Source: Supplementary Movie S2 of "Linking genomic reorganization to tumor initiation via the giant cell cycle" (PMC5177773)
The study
The authors treat human ovarian cancer cell lines with a single overnight dose of paclitaxel (500 nM, 16–18 h), a drug that disables the mitotic spindle, let them recover in regular medium, and follow individual cells by live fluorescence time-lapse to see what becomes of their chromosomes, microtubules and cell cycle.

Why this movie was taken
It follows a paclitaxel-treated Hey cell; a companion movie shows untreated Hey cells. Red is histone H2B fused to a red fluorescent protein (chromosomes, nucleus); green is α-tubulin-EGFP (microtubules, spindle). Single panel, widefield time-lapse, one frame every 12 min for about 53.5 h. No clock is printed. The figure legend says recording began on day 7, where day 1 is the first day after drug exposure; the methods are less clear on the start day for this movie. Scale bar 50 µm.

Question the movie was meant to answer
After paclitaxel treatment, what happens over about two days to the nucleus, the microtubules and the cell as a whole, and does the cell divide, and if so how?

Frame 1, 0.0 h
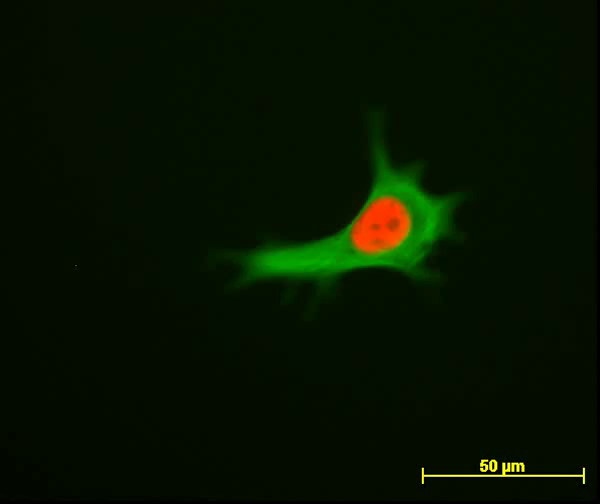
This is a single Hey ovarian cancer cell that survived a paclitaxel pulse and, by the legend, is about a week into recovery. H2B reports its chromatin and α-tubulin its microtubules. Normally such a cell duplicates its DNA and centrosomes in interphase, then rounds up, condenses its chromosomes and rebuilds its microtubules into a bipolar spindle that pulls sister chromatids apart before cytokinesis. Paclitaxel binds β-tubulin and stabilises microtubules, so spindles form badly. In other work, treated cells often die, or slip out of mitosis undivided and become polyploid, commonly with several nuclei or micronuclei. The movie asks which route this survivor takes and whether it can still divide.

At present the cell is in interphase. Its chromatin is decondensed within one smooth oval nucleus roughly 18 µm across, and the H2B-poor gaps inside are probably nucleoli, which would disassemble in mitosis. Microtubules surround the nucleus and run in parallel along a thick process, supporting a spread, polarised cell about 80 µm long with several finer protrusions; no spindle is present. The nucleus is not visibly fragmented, so the cell either escaped a failed mitosis or restored a single nucleus afterwards. Its DNA content cannot be judged from this frame.

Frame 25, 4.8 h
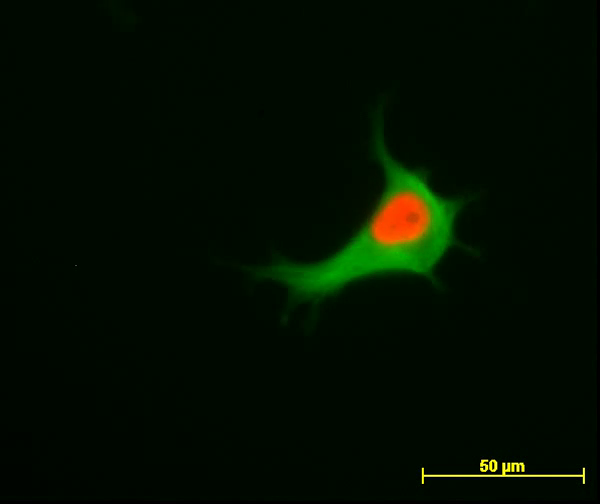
The cell stays in interphase and spends these hours adjusting its shape and position, with no sign that it is preparing to divide. Its chromatin remains decondensed in one smooth nucleus of about the same size, and the largest H2B-poor gap persists, which supports the nucleolus reading. The smaller gaps fade and return with focus, so their loss here is not evidence of nucleolar breakdown.

The nucleus has shifted about 6 µm away from the thick process, while that process bends and its microtubule-rich portion draws in toward the cell body. Fine protrusions come and go around the broad end, yet the cell makes little net progress. Actomyosin contraction and microtubule motors probably drive this, though neither is labelled. The microtubules still support a polarised shape and curve around the nucleus, so any lasting paclitaxel effect has not abolished interphase organisation. Slow cycling and cell-cycle arrest would look alike over five hours.

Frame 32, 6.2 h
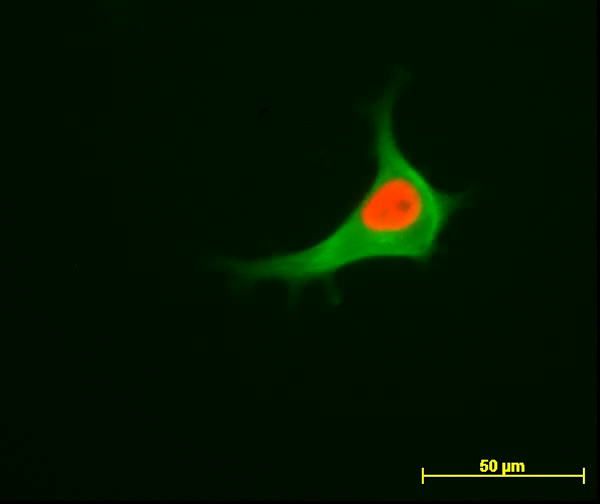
The cell remains in interphase and is remodelling into a more three-cornered shape. The process opposite the long arm thickens, gains microtubules and reaches roughly 6 µm further. Late in the interval the cell body and nucleus move about 4 µm toward it within some 12 minutes, while the tips of both main processes stay almost in place. This suggests anchored processes and contraction that pulls the body between them, probably by actomyosin. The broad margin also straightens, and microtubules gather into a bundle along it.

A small tubulin-rich patch sits beside the nucleus for most of the interval, probably a centrosomal microtubule-organising centre, though bundled microtubules could look similar. It does not resolve into two separating poles, so there is no evidence of spindle preparation. The chromatin stays decondensed around persistent nucleolar gaps in a single smooth nucleus. The cell can still reorganise microtubules and change shape, but this says nothing yet about whether it can divide.

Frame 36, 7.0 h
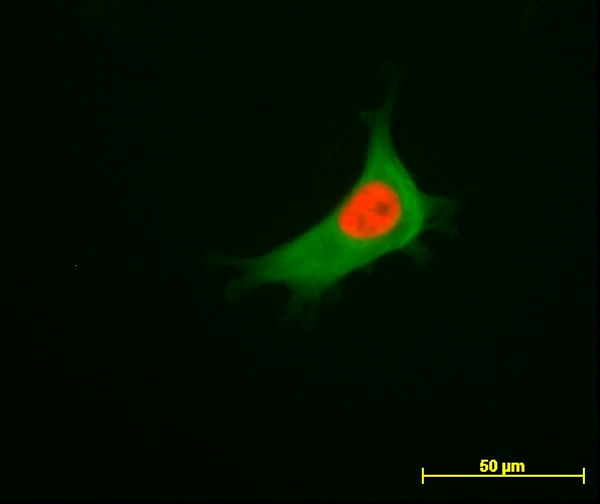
The cell is spreading into its long arm and moving its body that way, reversing its earlier shift toward the opposite process. Over 48 minutes the nucleus travels about 6–7 µm toward the arm. The arm, narrow and curved before, fills out into a broad lobe with short protrusions along its margin, while the tips of both main processes stay nearly in place. The broad corner on the other side draws in, and the fine extensions left there are probably retraction fibres or new protrusions. Rac-driven actin assembly in the arm, with contraction opposite, would explain this, but actin is unlabelled.

The microtubules spread evenly through the widened arm, and the bundle along the broad margin loosens, so that bundle was temporary. The nucleus looks slightly broader and its nucleolar gaps clearer, fitting a flatter cell, though focus could contribute. Nucleoli persist, chromatin stays decondensed and no spindle poles appear, so this is interphase spreading, the opposite of mitotic rounding.

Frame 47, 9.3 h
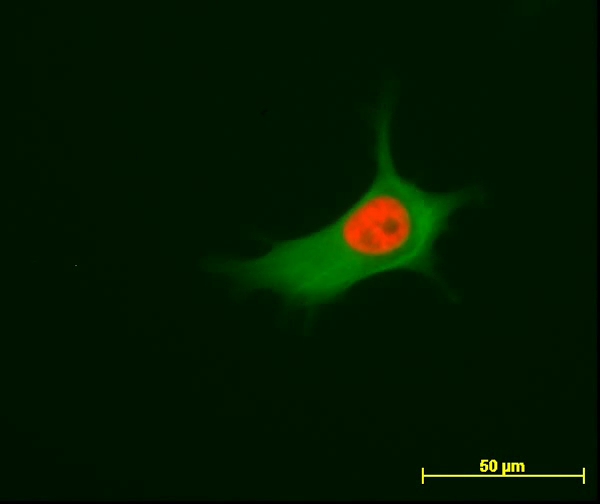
The cell is shifting from a spread two-ended shape toward a three-pronged one, still in interphase. It withdraws cytoplasm from the process opposite the long arm, which narrows from a broad cone to a slender stalk, its tip drawing back by a few micrometres. Meanwhile the nearby corner, which had carried only fine extensions, grows into a tapered process. Microtubules first form a dense arc between the nucleus and this corner, then extend into the new process, so at least one of those extensions was a real protrusion rather than a retraction fibre. Microtubules probably stabilise it after actin starts it, though actin is unlabelled.

The nucleus moves about 5 µm away from the thinning process, and the margin between the arm and the corner becomes concave, as expected for a contractile edge held between adhesions. The nucleus stays single and smooth, with its main nucleolar gaps persisting. The dense arc is not a spindle: it lies to one side of an intact nucleus without paired poles.

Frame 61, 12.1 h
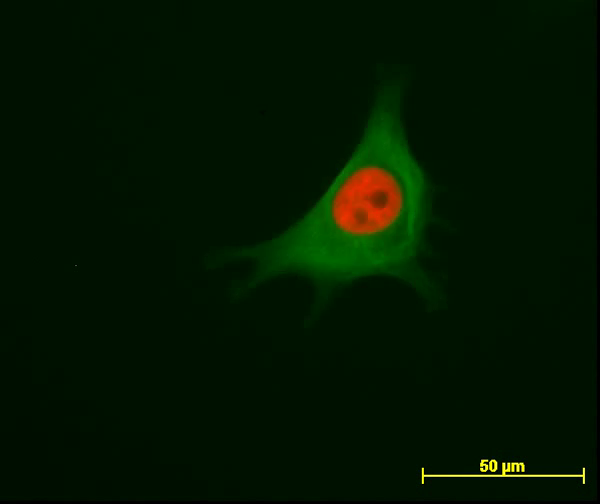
The interphase cell gives up its newest prong and reinvests in the stalk it had been emptying. From 9.3 to about 11 h the broad arm thins while its tip holds. Meanwhile the stalk gradually thickens and its tip advances about 5 µm, and the tapered process thins. The fast step comes between 11.7 and 12.1 h: that process is replaced by fine extensions, the nucleus shifts about 10 µm away from it, and the stalk base fills out into a broad cone. This fits an adhesion giving way, so that contraction pulls the body back toward the remaining anchors; the new scalloped margin between held tips also suggests tension.

The nucleus widens in the same step. Its outline had stayed near 275–280 µm² since 9.3 h, then reaches about 335 µm² within 24 minutes, with dimmer H2B, sharper nucleoli and nearly the same total H2B signal. That is too fast for chromatin growth, so the nucleus has most likely been flattened as the cell body spread over it. The microtubules entering the lost prong did not stabilise it for long; others bundle around that side of the nucleus, with no paired poles. It is still not entering mitosis.

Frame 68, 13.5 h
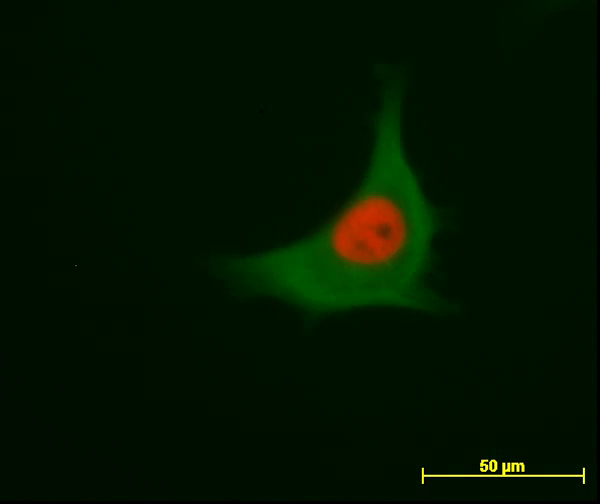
The interphase cell moves its body back toward the side it had pulled away from, largely undoing the jump just before 12.1 h. By about 12.5 h the nucleus has travelled roughly 8 µm away from the stalk, and it then settles with only small drifts. The cone at the stalk's base narrows again while its tip holds. On the opposite side, cytoplasm fills the scalloped gaps between the fine extensions, and the margin becomes one shallow arc about 9 µm further out, with the extension tips nearly fixed.

Those tips therefore probably kept their grip, so the adhesion failure I proposed was at most partial. Surviving attachments may have guided the re-spreading, presumably driven by actin, which is unlabelled.

The microtubule bundle beside the nucleus loosens into broader arcs, and tubulin fills the regained area. The two nucleolar gaps persist in a single smooth nucleus; their present faintness is defocus, not disassembly. There is still no sign of mitotic entry.

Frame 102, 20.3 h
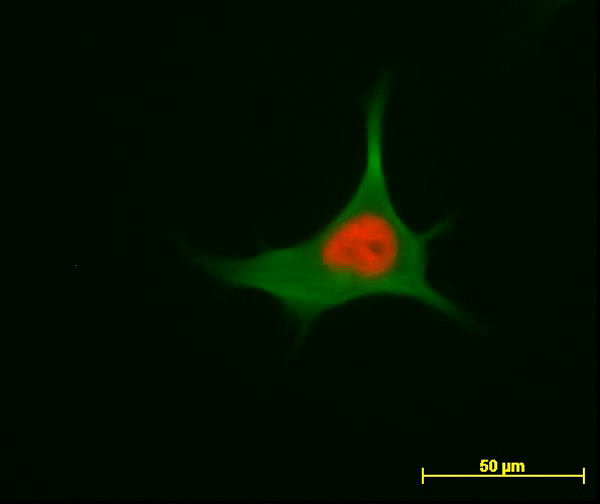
The interphase cell is drawing its cytoplasm in between anchored processes and becoming more branched. Until about 18 h it mainly reshuffles microtubules, while its nucleus broadens slowly, from roughly 355 to 390 µm² in outline. Afterwards its margins turn concave. One main process narrows to a tubulin-dense neck, the other reaches further in a thin tip, and the fine extensions consolidate into slender, microtubule-containing branches. Contractile tension with adhesions held at the tips would explain this, though neither myosin nor adhesions are labelled.

The nucleus stays smooth through 20.1 h, then changes abruptly. Between 19.9 and 20.3 h it shifts about 7 µm away from the narrowing neck, its outline shrinks to about 330 µm², and an indentation appears on its far side, facing the concave margin. Because neck, position, area and notch change together, a sudden mechanical shift that slackened a flattened nucleus is the likeliest cause. Tubulin fills the notch, so microtubules or a centrosome pressing on the envelope could contribute. The more uneven chromatin could be early condensation, but the main nucleolar gap persists and neither paired poles nor rounding appears. A single notch is not yet fragmentation.

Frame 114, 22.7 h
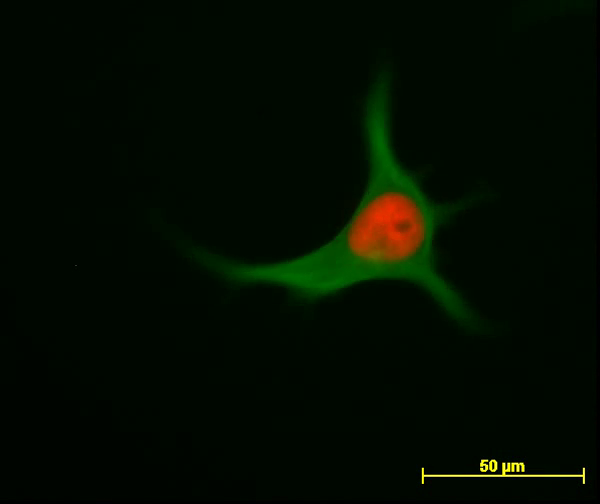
The cell, still in interphase, moves its body away from the broad main process and toward the slender branches on the opposite side. The nucleus hardly moves until about 21.1 h, then shifts roughly 10 µm, about half of that within 24 minutes. The broad process drains into a long, curved, microtubule-rich arm while its tip reaches a few micrometres further out. A side branch at its base shrinks to a stub between 21.9 and 22.3 h, and a slender branch ahead of the nucleus lengthens by about 10 µm. Contraction between anchored tips, with a local attachment probably lost, would explain this.

The nuclear notch has largely smoothed out by 20.7 h, so it was a reversible deformation rather than lasting lobulation, and the chromatin unevenness did not progress to condensation. A tubulin patch still overlaps that nuclear edge, consistent with a centrosome or microtubules indenting the envelope. The main nucleolar gap persists, and no paired poles or rounding appear.

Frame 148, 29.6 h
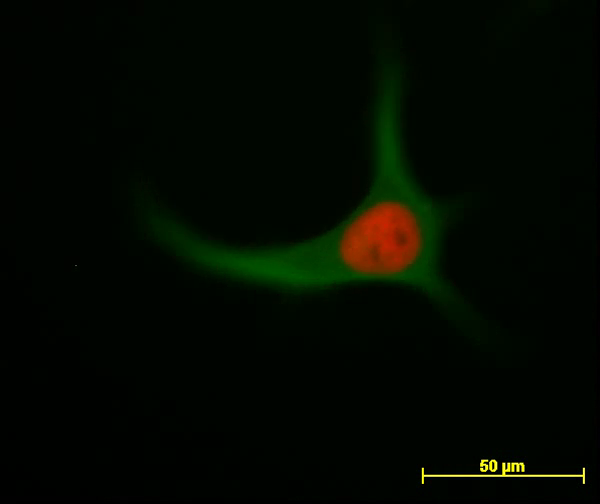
The interphase cell settles into a stable three-armed shape, and its nucleus wanders by only a few micrometres while activity moves to the processes. The long curved arm extends and fills with microtubules toward its tip, which probably strengthens it. The stub at its base regrows into a thin side branch by about 25 h and is gone again by about 29 h. The slender branch opposite reaches roughly 10 µm further by 27.4 h, then partly withdraws. Balanced pull from the anchored arms would explain why the body travels so little.

The nucleus reaches its broadest outline, rising from about 365 µm² to a peak near 425 µm² around 27.6 h, roughly 1.8 times its starting area. This slow part of the widening could be real growth as well as flattening. Total H2B signal has stayed within a few per cent since 12 h, so it gives no sign that chromatin content doubled, although bleaching could hide some increase; area alone cannot establish ploidy. A tubulin patch over the nuclear edge fades and a second nucleolus-like gap shows there, so a stable centrosomal indentation looks unlikely. Decondensed chromatin and persistent nucleoli still show no mitotic entry after nearly 30 h, consistent with a long interphase or arrest.

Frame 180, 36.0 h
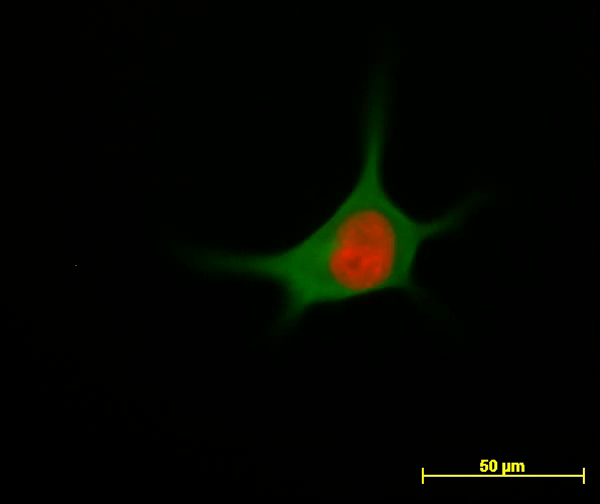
The interphase cell pulls in its long arms and gathers into a more compact, many-pronged shape. The slender branch first fills with microtubules and lengthens until about 31.8 h, then withdraws by tens of micrometres by 35 h. The curved arm straightens and shortens over similar hours, partly re-extending a faint tip by 36 h. Its base broadens and regrows a side process, while a thin prong strengthens opposite. The nucleus moves about 10 µm toward the arm from 31.8 h, fitting contraction after some anchors weaken.

Tubulin signal becomes stronger in the cell body, probably because microtubule-rich cytoplasm has drawn inward. Tubulin begins to press into the nucleus's arm-facing side by about 34 h, and a clear tubulin-filled notch is present at 34.8 h and again at 36 h, so this one lasts longer than the notch at 20.3 h. An untreated Hey cell in the companion movie shows a tubulin-rich nuclear groove with two foci in the hours before it divides, so centrosomes pulling on the envelope ahead of mitosis are a good candidate here; wrinkling of a less spread nucleus also fits. Nuclear outline falls only from about 400 to 370 µm². Chromatin looks more uneven, but a nucleolar gap remains and no paired poles are visible, so mitotic preparation is possible rather than shown.

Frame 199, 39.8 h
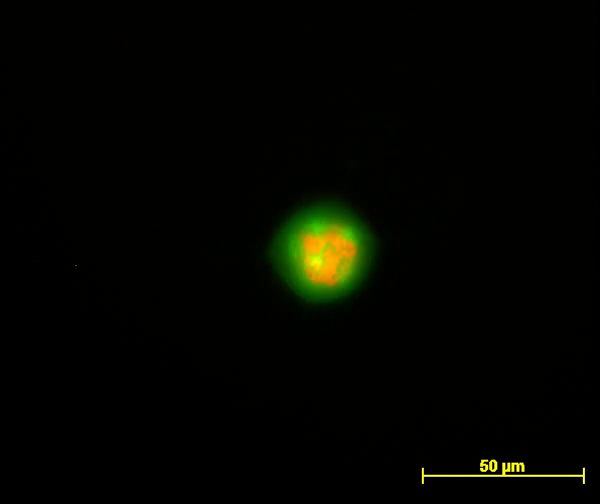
The cell has entered mitosis and now appears to be in prometaphase, which rules out permanent arrest. The approach takes hours. From 36 to 39.2 h it withdraws its arms, its nucleus shrinks from about 370 to 315 µm², tubulin gathers densely on the notched side, and the nucleolar gaps fade, being hard to find by 38.2 h, as expected in prophase. By 39.4–39.6 h one or two small tubulin foci lie over the nucleus near its edge, probably centrosomes; in other human cells separated centrosomes sit beneath the nucleus before envelope breakdown (PMC7262599). This supports a centrosomal cause for the later notches.

The rest is fast: within the 12 minutes to 39.8 h the arms vanish and the cell becomes a sphere about 30 µm across, as mitotic kinases loosen adhesions and cortical tension rises. The smooth nuclear outline gives way to a ragged, clumped chromatin mass about 18 µm wide, indicating condensed chromosomes and probably envelope breakdown. Concentrated tubulin lies beside and over the chromosomes in at least three patches, with no aligned plate. That could be a normal spindle still assembling or a multipolar one, which extra centrosomes or paclitaxel damage can produce. Apoptotic rounding is less likely without blebs or scattered chromatin fragments.

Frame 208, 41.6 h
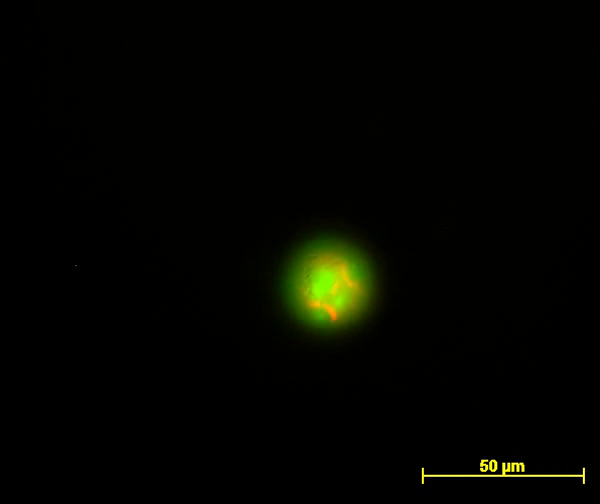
The cell is held in mitosis and is building what now looks like a multipolar spindle. By 40.2–40.4 h tubulin concentrates into one large central mass, and the chromosomes surround it as a ring that persists through 41.0 h. That could be a prometaphase chromosome ring, a monopolar spindle or a bipolar one seen end-on. By 41.4 h the ring resolves into curved chromatin bands, and at 41.6 h these lie between a large tubulin focus, a smaller neighbour and at least one, probably two, further foci near the cortex. Bands bounded by several poles are what branched metaphase plates produce, strengthening the multipolar reading at 39.8 h, although spindle tilt and widefield blur prevent a firm pole count.

Extra centrosomes or fragmented poles could be responsible. The cell stays spherical without a furrow, and no chromatid separation is clear. It has spent nearly two hours rounded. In the untreated companion movie two Hey cells take about one hour from rounding to anaphase and a third nearly four, so this could be a modest spindle-checkpoint delay while kinetochores attach, but it is not outside the untreated range. The checkpoint is unlabelled.

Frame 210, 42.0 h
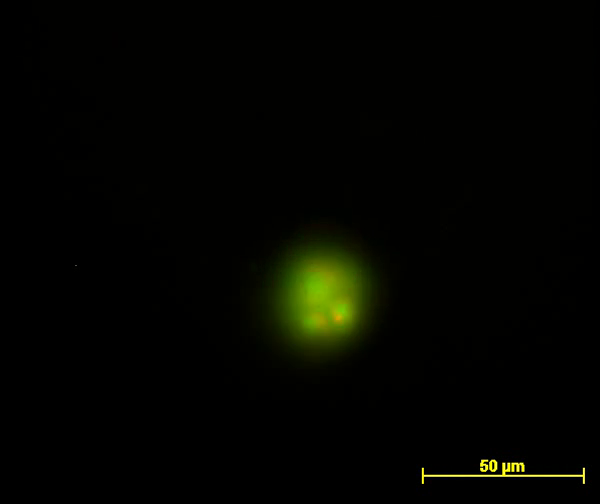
The cell has probably just passed from metaphase into anaphase, and on a spindle with more than two poles. At 41.8 h the condensed chromosomes still form connected bands that branch between the large tubulin focus and two smaller ones, so three poles now look well supported; a fourth near the cortex remains uncertain. By 42.0 h that network is gone. The bright band between the two smaller poles is replaced by two chromatin patches about 6 µm apart, each beside its own pole, and those poles have moved from about 7 to 10 µm apart.

Sister chromatids parting as separase cuts cohesin, with the poles then spreading, would explain so abrupt a change within 12 minutes. The cell has also lost focus, however, so how chromatin divides around the large pole is unclear, and tilt could exaggerate the separation. The cell looks slightly elongated but shows no definite furrow. A three-way split would probably give unequal chromosome sets.

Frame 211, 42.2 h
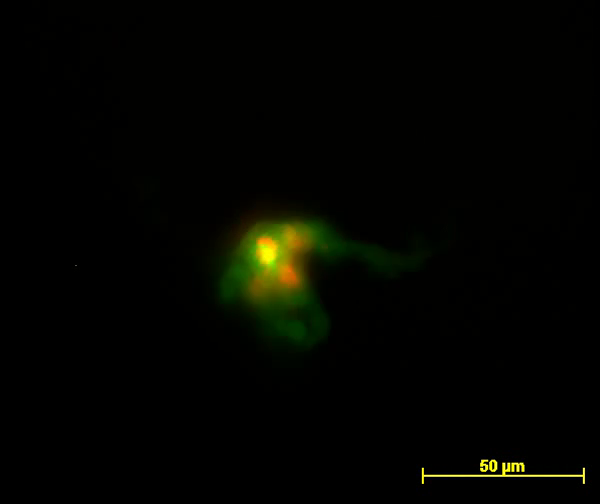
The cell is leaving mitosis, its chromatin now in several separate masses rather than two equal sets. At least four unequal, compact H2B masses, mostly 5–8 µm wide, lie a few micrometres apart. This supports multipolar anaphase and makes the three-way split I suggested too simple: a fourth pole, or lagging chromosomes gathering into their own mass, would explain the extra one. The separate spindle poles are no longer recognisable; tubulin is strongest over the brightest chromatin mass, perhaps a spindle remnant or a still-rounded portion seen through depth.

The cell also bursts out of its sphere, filling new lobes and an arm at least 30 µm long within 12 minutes, while its body shifts about 15 µm. That speed is normal for these cells: an untreated Hey cell in the companion movie throws out a long polar lobe within 12 minutes of anaphase. The arm's tip lies close to where a prong ended just before rounding, and a faint patch marks the old site of the opposite arm, so the daughters are probably respreading along retraction fibres left at rounding, as described in other cells (PMC7614879). The deep concavity between lobes could be a furrow or simply a spreading edge. No clear boundaries separate daughters, so multiple daughters and one multinucleated cell both remain possible. Apoptotic fragmentation is less likely given the extending arm.

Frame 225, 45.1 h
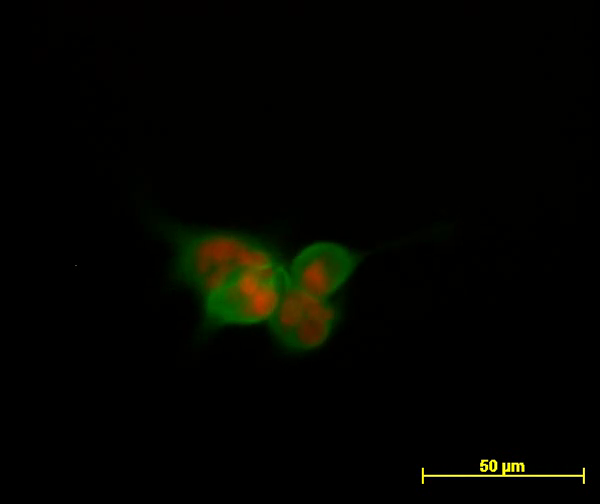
The cell completes a multipolar division, or comes close to it: one mother has partitioned into what look like four bodies. After briefly drawing together at 42.6 h, out of focus, it shows cleavage clefts by about 43.2 h that set two smaller lobes apart from a larger one. By 44.4 h the larger lobe also shows two bodies, each outlined by its own tubulin rim around its own chromatin, though they overlap, so this boundary is less certain than the others. Tubulin strands converge where the bodies meet, as expected of central-spindle microtubules squeezed into midbodies by several furrows. Abscission is unproven, so the daughters may still be connected and could fuse back.

The chromatin masses become larger, dimmer and smoother, consistent with decondensation and envelope reassembly. The shares look unequal: one daughter has a single main nucleus with a faint satellite beside it, probably a micronucleus, while others contain lobed or multiple nuclei, probably from scattered chromosomes enclosed separately. Microtubules return to the cortex and processes reappear by 45.1 h, one of them along a thin strand left from the earlier arm, arguing against apoptosis. The early spreading at 42.2 h was therefore largely transient, and the deep concavity then may have been an early furrow.

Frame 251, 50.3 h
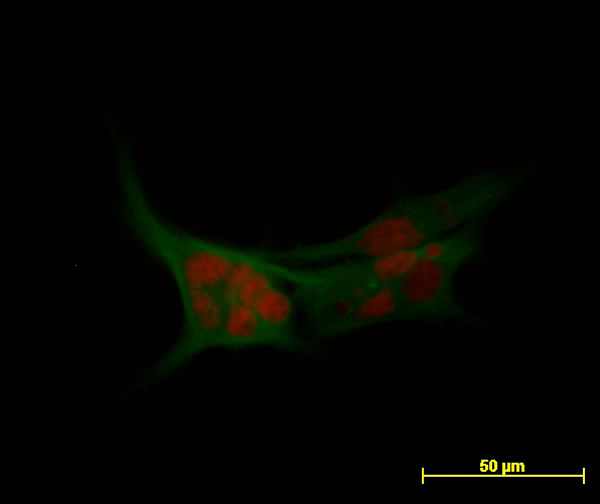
The daughters return to interphase and respread as three cells, each with its chromatin in more than one nucleus. The rim dividing the two overlapping bodies of the larger lobe is still sharp at 45.2–45.6 h, then fades, and it is gone by about 46.5 h, leaving one cell with at least six unequal nuclei. Furrow regression or re-fusion would explain this, so the fourth body was most likely an incomplete cleavage, although close overlap is possible. The other two daughters stay distinct, with gaps between them clear from about 48.1 h. One has a main nucleus plus faint micronuclei; the other has about three larger nuclei and several micronuclei. Tubulin is excluded from even the small ones, as from separate enclosed nuclei. Envelopes probably formed around chromosome groups scattered by the multipolar anaphase.

Microtubules refill long arms as the two distinct daughters move roughly 25–30 µm away from the multinucleated cell. In the three-nucleus daughter a small bright tubulin focus lies among the nuclei from about 49.9 h, probably its microtubule-organising centre. Tubulin-rich strands still reach toward the multinucleated cell, either overlapping processes or a residual bridge, so abscission remains unproven. All survive so far without apoptotic blebbing; whether they can proliferate is unknown.

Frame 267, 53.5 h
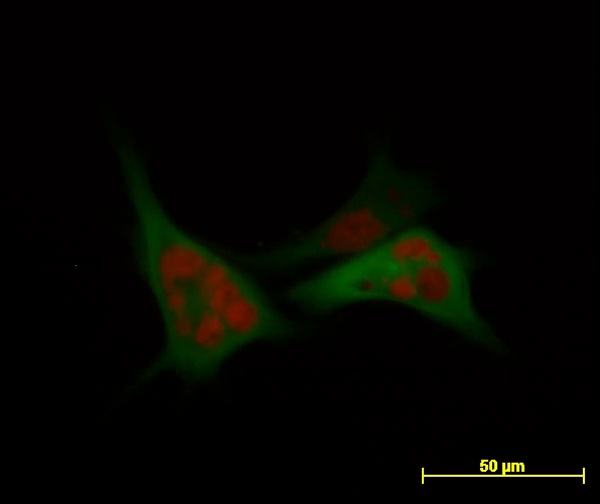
The three daughters keep separating as independent, migrating interphase cells. The tubulin-rich strand from the multinucleated cell toward the three-nucleus daughter thins and is gone by 51.9 h, and that daughter's near end then tapers free. This supports completed separation of these two, whether the strand was a bridge or an overlapping process. The other daughter still trails a thin tail toward the multinucleated cell, so its abscission is less certain.

The multinucleated cell's nuclei shift about 8 µm away from the three-nucleus daughter and surround a tubulin-containing centre, probably a shared microtubule-organising region. The three-nucleus daughter narrows and draws its nuclei around its bright tubulin focus, and its tubulin signal climbs steadily from about 50.5 h. Summed over both smaller daughters the signal rises by roughly half while that of the multinucleated cell stays level, so thickening alone probably does not explain it; more labelled tubulin may be made or retained, though the cause is a guess. Its nuclei stay intact, so this is not mitotic entry. Its neighbour redirects its leading arm while its nucleus slides about 10 µm backward.

The nuclei and micronuclei persist without apparent fusion. About 11 h after anaphase, this survivor has yielded three living, unequal, multinucleated or micronucleated cells; their long-term fate remains unknown.

